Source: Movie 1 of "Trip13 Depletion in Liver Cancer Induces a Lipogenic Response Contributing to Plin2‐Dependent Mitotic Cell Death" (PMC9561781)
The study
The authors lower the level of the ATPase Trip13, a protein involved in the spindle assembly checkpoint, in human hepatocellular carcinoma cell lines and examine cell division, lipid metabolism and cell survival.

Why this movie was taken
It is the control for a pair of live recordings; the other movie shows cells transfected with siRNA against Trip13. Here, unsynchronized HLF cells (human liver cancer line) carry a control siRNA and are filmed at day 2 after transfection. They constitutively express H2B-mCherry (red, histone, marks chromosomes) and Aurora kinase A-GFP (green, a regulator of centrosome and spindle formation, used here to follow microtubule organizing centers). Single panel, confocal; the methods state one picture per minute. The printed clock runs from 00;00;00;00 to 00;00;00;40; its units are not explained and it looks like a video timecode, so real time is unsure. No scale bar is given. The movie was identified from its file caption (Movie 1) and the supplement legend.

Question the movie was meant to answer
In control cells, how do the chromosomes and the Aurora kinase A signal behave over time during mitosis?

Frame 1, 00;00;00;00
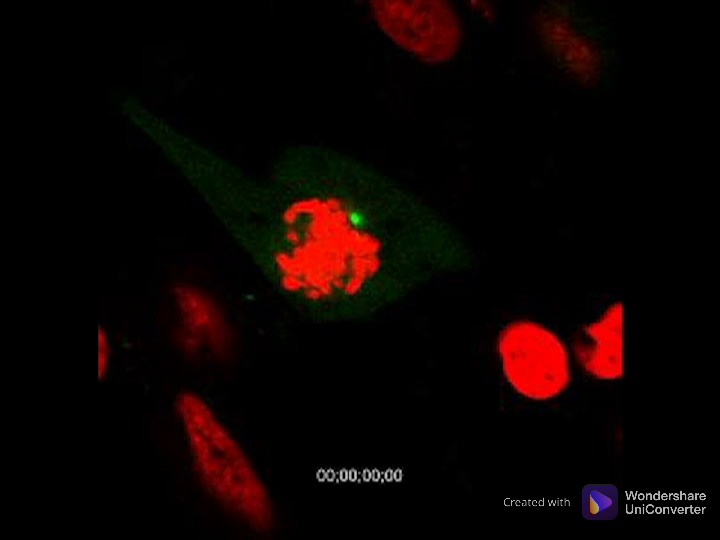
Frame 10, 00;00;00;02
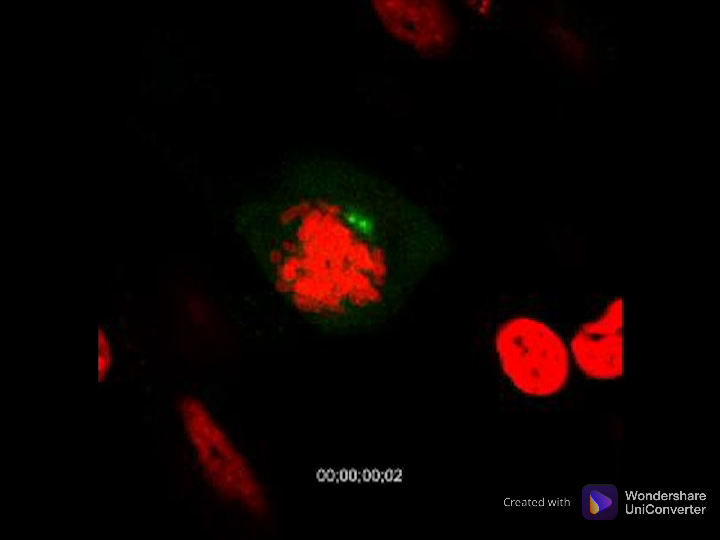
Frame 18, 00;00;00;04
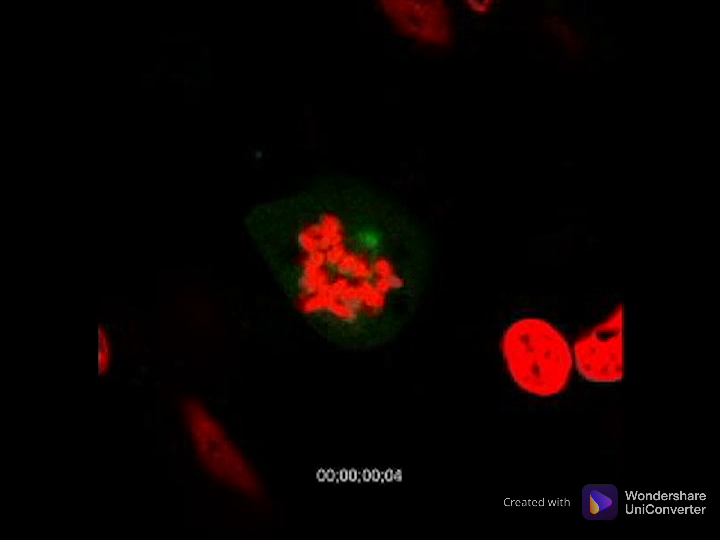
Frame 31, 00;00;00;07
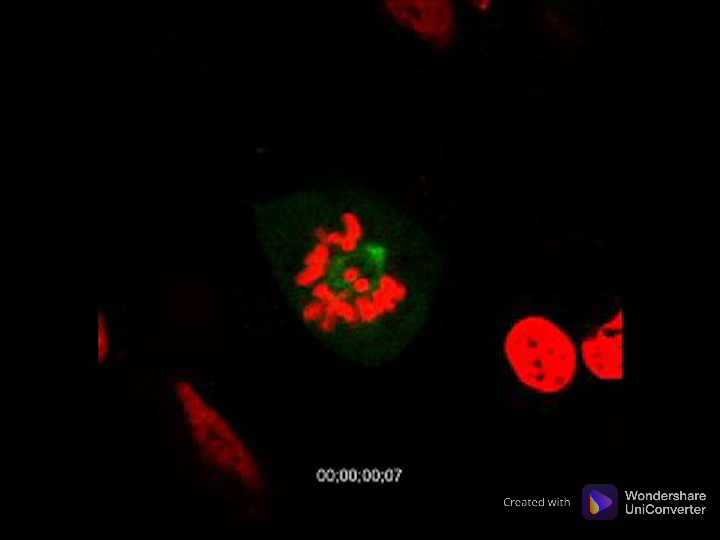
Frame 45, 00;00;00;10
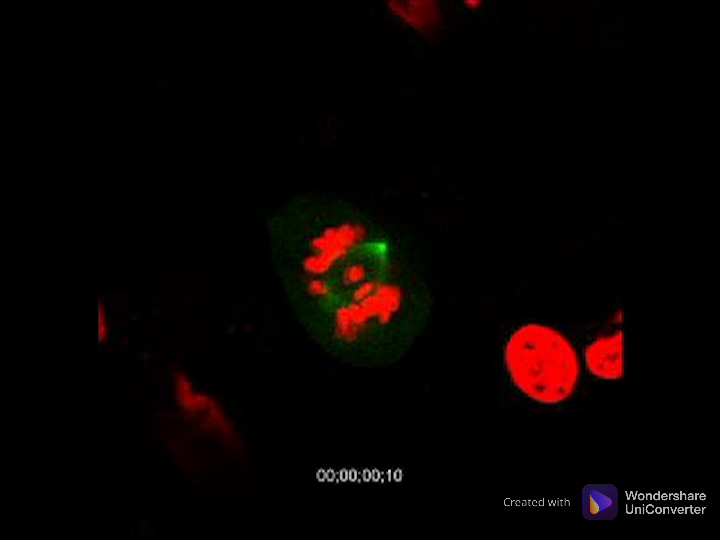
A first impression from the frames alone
Cell divides almost at right angles to its original long axis, after a metaphase spindle that lay closer to that axis. Seen: at frame 1 the cell is elongated from the long process to its opposite pointed end. At frames 61-96 the pole-to-pole axis is tilted only about 25 degrees from that long axis (by eye). At frames 109-117 it turns away, and at frames 147-156 the sister sets separate along a line nearly perpendicular to it. The final axis is nearer the oblique axis of frames 45-51 than the metaphase axis. Established: in many adherent cells, retraction fibres and remembered interphase shape bias the spindle toward the former long axis. Inference: the cue was weak or overridden here, or the spindle left a near-aligned state late. The notes treat the turn only as a dynein movement and do not relate it to prior shape. Tilt limits the angle estimate.

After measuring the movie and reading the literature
Liver cancer cell divides across its earlier length
One control liver cancer cell that was stretched out in the first picture divided roughly across that stretch, after its spindle had lain closer to it for most of metaphase; similar mismatches have been measured in other cultured cells.

First, what is missing: this is one division of one cell (1 of 1) in a single optical section. The tests that the cause needs, many HLF cells, z-stacks and a membrane or adhesion marker, cannot be run on these files.

A flat cell usually rounds up to divide, and its spindle tends to settle along the cell's former length. The first reader noticed that this control cell does not.

The geometry is there. In the first picture the outline points along 150 degrees with aspect ratio 2.25. Two poles are first clear at 44 degrees, swing during chromosome alignment, and through most of metaphase lie 18-31 degrees from the first axis. Over about three pictures, frames 105-117, the plate turns from 84 to 127 degrees. Sister chromosomes separate along 57-64 degrees, 86-90 from the first axis. A neighbour's position and a vacuole in the cell stay put, so the image was not rotated.

Several measurements weaken 'right angle'. The first axis comes from one picture of a cell already rounding; without one thin process the body has aspect ratio 1.32 and points along 163 degrees. Against the metaphase outline the division is 58-71 degrees off, against the late outline only about 26-42, and by the last pictures the daughters lie 67-76 from the first axis. The plate normal before anaphase, 26-39 degrees, is only 56-69 from it. Focus changes, one pole disappears and one sister set is seen end-on, so the spindle is tilted. By geometry, tilt alone should not make division along a flat first axis look perpendicular, but the true turn is unmeasured. 'Across rather than along the first outline' is safe; 'perpendicular' depends on the reference.

The paper treats pole number, timing and lipid droplets, not this. The Trip13 movie has no anaphase in the frames viewed, so nothing can repeat.

Published base rates are mixed. In 55 HeLa cells, shape predicted division within 30 degrees in 55.4%. In another study the mean error was only 13.4 degrees in 81 HeLa cells, against which this cell would be unusual, but 32 with disagreeing interphase and prometaphase axes averaged 42.5. That paper's prometaphase rule does not fit this cell. Ras-transformed cells that lose retraction fibres also misorient, a possible mechanism with no test here.

Judgement: the observation is confirmed for this cell. 'Weak or overridden cue' is possible but undemonstrated. It is one HLF example of a known kind of mismatch.

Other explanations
1. Division follows the prometaphase outline (PMC12193269), about 5%. For: the outline axis does shift from 150 to about 125-140. Against: sisters are still 58-71 degrees off 122-128.
2. Division follows the late outline or unseen adhesions in another direction, about 15%. For: the outline moves to 90-99 and a lobe appears upper right from frame 117, about 26-42 degrees from the sister axis. Against: outline and spindle turn together, so cause and effect cannot be separated; no adhesion marker.
3. Out-of-plane geometry and a changing focal plane are the main cause of the apparent turn, about 18%. For: one pole lost, rosette-shaped sister set, neighbours defocus, and plate normal (26-39) and sister axis (57-64) disagree by about 20-35 degrees. Against: sister centroids separate 74 to 108 px in the plane; by geometry (cos 3D angle = cos tilt x cos projected angle) tilt alone cannot make division along a flat first axis look perpendicular. No z-stack, so not settled.
4. Image rotation or splice, about 2%. Against: neighbour position and vacuole are stable; the out-of-order last frame (179 repeats 175) comes after division.

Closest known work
Nearest: PMC12193269 (opened), live HeLa and NIH/3T3; a subset fails to divide along a clear long interphase axis. Same: mismatch with the earlier long axis. Differs: those cells follow the prometaphase axis, this one is 58-71 degrees off it; FAK-null cells there miss both axes (means 37 and 33 degrees). Left as new: one HLF example, with a late turn.
PMC4910015 (opened): shape predicts HeLa division within 30 degrees in 55.4% of 55 cells. Same: many miss. Differs: population; no late turn described in passages read.
PMC7614879 (opened): Ras-transformed MCF10A sever retraction fibres and misorient, mostly out of plane. Same: loss of orientation and tilt. Differs: Ras induction, 3D.
PMC6597755 (opened): says interphase shape can bias spindle rotation in human cells, citing papers I could not open (PMC3865054, PMC4601064, PMC6122980).
PMC7521479 (abstract only): the rule of alignment with the interphase axis. The searches returned no paper on HLF division axis.

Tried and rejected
Camera rotation or splice: not supported by neighbour position and vacuole. Prometaphase-outline rule: measured, 58-71 degrees off. Tilt as sole cause of the projected right angle: argued against by geometry only; not measured. First mask left a notch at the vacuole; repeated with convex hulls at three thresholds. Pole picking after frame 110 found one pole, so plate normal and sister axis were used, and they disagree by 20-35 degrees. Movie 2: no division to measure. Literature search for HLF division axis: nothing found.

